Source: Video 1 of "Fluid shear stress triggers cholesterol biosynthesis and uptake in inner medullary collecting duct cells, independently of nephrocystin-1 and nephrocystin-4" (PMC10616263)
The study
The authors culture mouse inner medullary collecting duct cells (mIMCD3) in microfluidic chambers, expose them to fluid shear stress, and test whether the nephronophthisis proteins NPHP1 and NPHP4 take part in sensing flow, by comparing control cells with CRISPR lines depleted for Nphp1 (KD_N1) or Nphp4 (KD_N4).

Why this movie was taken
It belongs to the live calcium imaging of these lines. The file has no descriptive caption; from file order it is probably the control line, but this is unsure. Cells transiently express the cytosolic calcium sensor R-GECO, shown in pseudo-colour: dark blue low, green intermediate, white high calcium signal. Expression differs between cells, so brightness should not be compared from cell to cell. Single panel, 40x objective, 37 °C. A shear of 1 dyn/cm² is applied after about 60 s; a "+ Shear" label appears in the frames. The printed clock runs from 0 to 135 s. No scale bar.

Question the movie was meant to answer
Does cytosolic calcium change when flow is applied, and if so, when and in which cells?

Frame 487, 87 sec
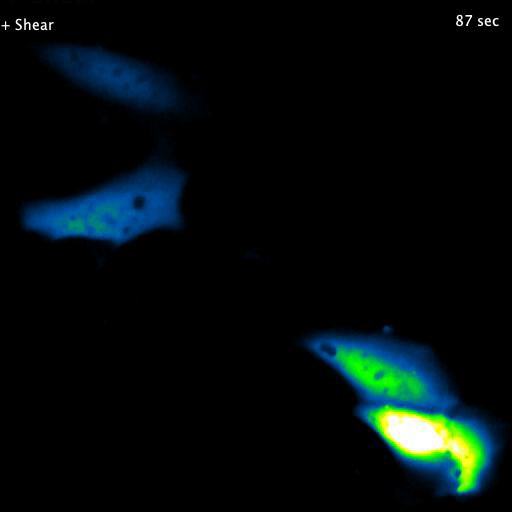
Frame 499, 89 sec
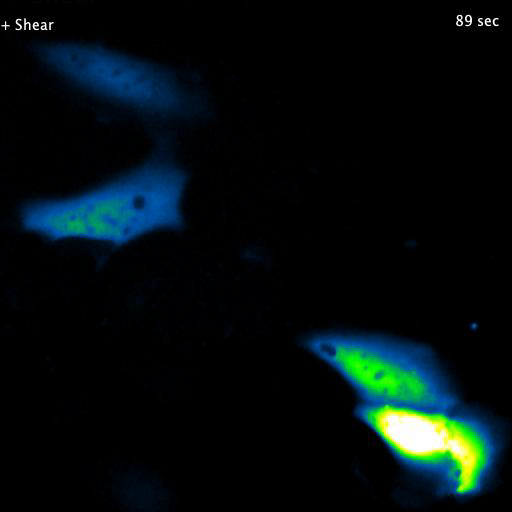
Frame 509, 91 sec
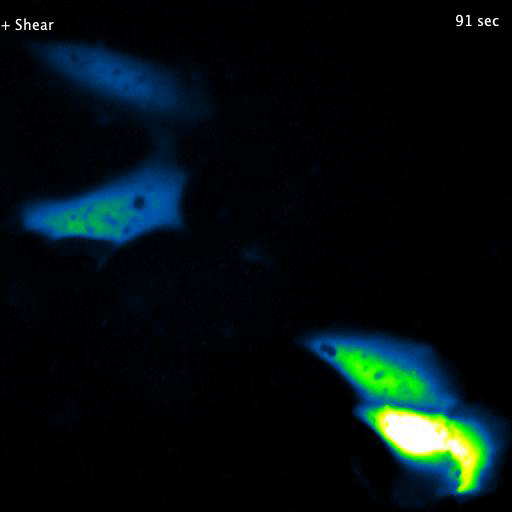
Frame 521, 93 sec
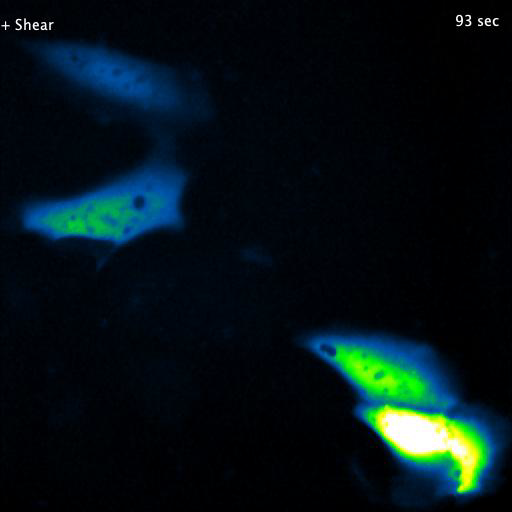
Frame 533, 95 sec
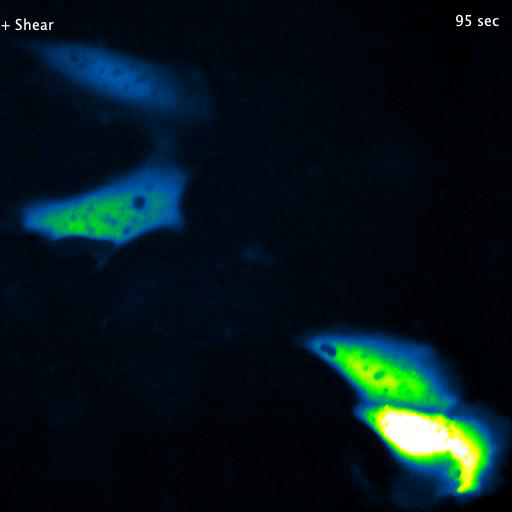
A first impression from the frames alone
The calcium rise coincides with a passing haze and drifting material, so a chemical bolus could be its trigger. Seen: the field is dark and free of particles for the first 20 s or so of labelled flow. From about 85-88 s a haze builds, a bright speck crosses beside the apposed pair, and faint patches appear. The haze is strongest near 95-98 s and mostly gone by about 108 s. The true calcium gain begins near 88 s, peaks at about 98-101 s and declines as the haze clears. Established: flow perturbation can make epithelial cells release ATP, and ATP raises calcium through purinergic receptors. Inference: fluid from the tubing or upstream chamber may arrive about 24 s after the label, carrying fluorescent medium, debris, released sensor or ATP. The cells might then answer a transported agonist rather than shear itself. This would explain both the delay and the single transient under continued flow. The notes treat the haze mainly as an offset to remove, not as a possible marker of the stimulus.

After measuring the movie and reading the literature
Background glow inflates and precedes the calcium rise
In all three movies of kidney cells under flow, the whole picture brightens first and a real but smaller calcium rise follows (about 4 to 21 seconds later, depending on the cell), but what causes the glow, and whether any arriving chemical triggers the cells, was not tested.

The first reader noticed that the calcium rise in this flow movie comes with a passing glow, and asked whether a chemical in arriving fluid, rather than shear, might be the trigger. The tests that would answer this (inert dye, apyrase, raw camera files, replicates) could not be run. The glow itself is real: the field is black until about 85 s, brightest at 96-98 s and dark again near 110 s, with drifting particles.

The display clips the field at black, so most of the glow is hidden. Regressing each cell's pixels on their own pattern separates added glow from true gain. In 4 of 4 cells about 74-86% of the brightening at 97 s is added glow, and 63-82% at 101 s. A calcium rise remains: it begins at 89-91 s, peaks at 101-105 s at roughly 10-40%, and trails the glow by 4-6 s. The numbers are safest in two cells; the bright pair is partly saturated.

Both knockdown movies brighten across the field within one frame near the flow label, then further. Gain follows in 7 of 8 cells of Video2, after 4-21 s, and in 10 of 10 of Video3, after 4-7 s. The order fits a transported trigger. But the glow stays high to the end in both movies while calcium subsides, so a clearing bolus is not needed to end a transient. Background also jumps everywhere at once in 3 of 3 movies, and its fast fluctuations show no left-to-right delay in two movies. That points to an optical background, though the lag test had no positive control and failed in Video3. Against this reading, the main haze is smooth and brighter upstream, as fluid could be. Flow was visibly on at 75-77 s, so late flow onset does not explain the delay; cell latency or arrival of a signal might.

The paper labels this field control and shows the glow in Figure 2B without comment. It reports delays of 17, 5 and 2 s for control, Nphp1 and Nphp4 knockdowns and describes no arrival dye or ATP block. ATP release by shear and medium displacement is well known, and endothelial work times arrival with rhodamine.

Verdict: a background artefact of untested origin riding on a smaller real response. The bolus is neither shown nor excluded. A delivery effect on the genotype difference remains possible at about 10%; timed from the first step, control is still slowest, which speaks against it.

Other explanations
(a) Transported chemical bolus such as ATP (about 15%). For: haze precedes gain in 3 of 3 movies; flow was on by 75.4 s without gain until 89-91 s; release of ATP by shear is well established. Against: haze persists while calcium ends in 2 of 2 other movies; single-frame whole-field steps; the clean +12 step at 65.5 s evoked no gain; in Video2 the lag from first offset is uneven (4.2, 4.5, 6.3, 8.4, 10.1, 18.8, 21.2 s; none in 1 of 8). Not excluded: a bolus could pass under a persisting optical glow. No chemical evidence either way.
(b) Fluid exchange (fluorescent medium, debris) as an inert bystander (about 20%). For: particles increase with the haze in the main movie, upstream gradient. Against: the step behaviour above; medium is phenol-red-free.
(c) Whole rise is offset artefact (under 5%). Against: gains of 1.13-1.41 in 4 of 4 main cells outlast the offset peak; Video3 cells peak at different times (68-80 s), up to 1.45; at pure steps the slope is 0.94-1.01 in 17 of 18 regions counted (4 main, 4 Video2, 10 Video3), the exception being a dim Video2 region at 0.79, so offset does not fake a gain.
(d) Focus or stage shift (unlikely): shifts about 1 px in main, below 0.4 px in the others; no sharpness break at 85-98 s. In Video3 sharpness does dip at 67-74 s, so a small focus contribution there is not excluded.
(e) Spontaneous activity: cells in Video2 and Video3 also show transients before flow (for example at about 4, 17 and 35 s), so some post-flow events in those movies may be unrelated to flow.

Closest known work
Nearest opened: PMC5610203, a review that medium displacement and shear release ATP from cultured cells, including collecting duct and MDCK, and complicate interpretation. Same confound in general; nothing on haze or delivery timing. It cites Rodat-Despoix 2013, titled as showing shear calcium in MDCK to be ATP dependent whatever the cilium (not opened). PMC5641940 (opened): flow calcium in OK kidney cells on Ibidi slides requires released ATP and cilia; Fura-2 ratio, no bolus. PMC6190056 (opened): separates shear from ATP in endothelial cells, timing chemical arrival with rhodamine and subtracting background; the control missing here. PMC10616263 (opened): same movies, haze visible in Fig 2B. PMC7914997 (abstract only): model of ATP plus shear. What is left as new is only a technical caveat for these three movies: size and timing of the additive background. Searches found no paper using a passing haze as a stimulus marker; titles and abstracts only.

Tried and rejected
Plain background subtraction: rejected, because the field is clipped at black and it under-corrects. Replaced by pixelwise gain/offset regression, checked on offset-only steps. Gain sizes stay approximate because the colour table is a model. Knockdown gain onsets rest on linear extrapolation of bleaching, which curves, so they may be biased early; the detection threshold also missed 1 of 8 Video2 cells. A crude raw-brightness onset test fires on the steps in every region (65.3, 59.7, 58.2 s) while gain onsets have medians of 91, 68 and 64 s; I do not claim the authors used such a test. Left-right lag as a test of advection: zero lag in main and Video2 but no positive control; uninterpretable in Video3. Flow starting only at 85 s: rejected by the object at 75.4-77.2 s. When flow began in the other movies could not be fixed: first clear moving objects appear at 62.1 s (Video3) and 79.7 s (Video2, after calcium gain had begun in most cells). Low-threshold particle counts were dominated by edge and codec noise and not used.

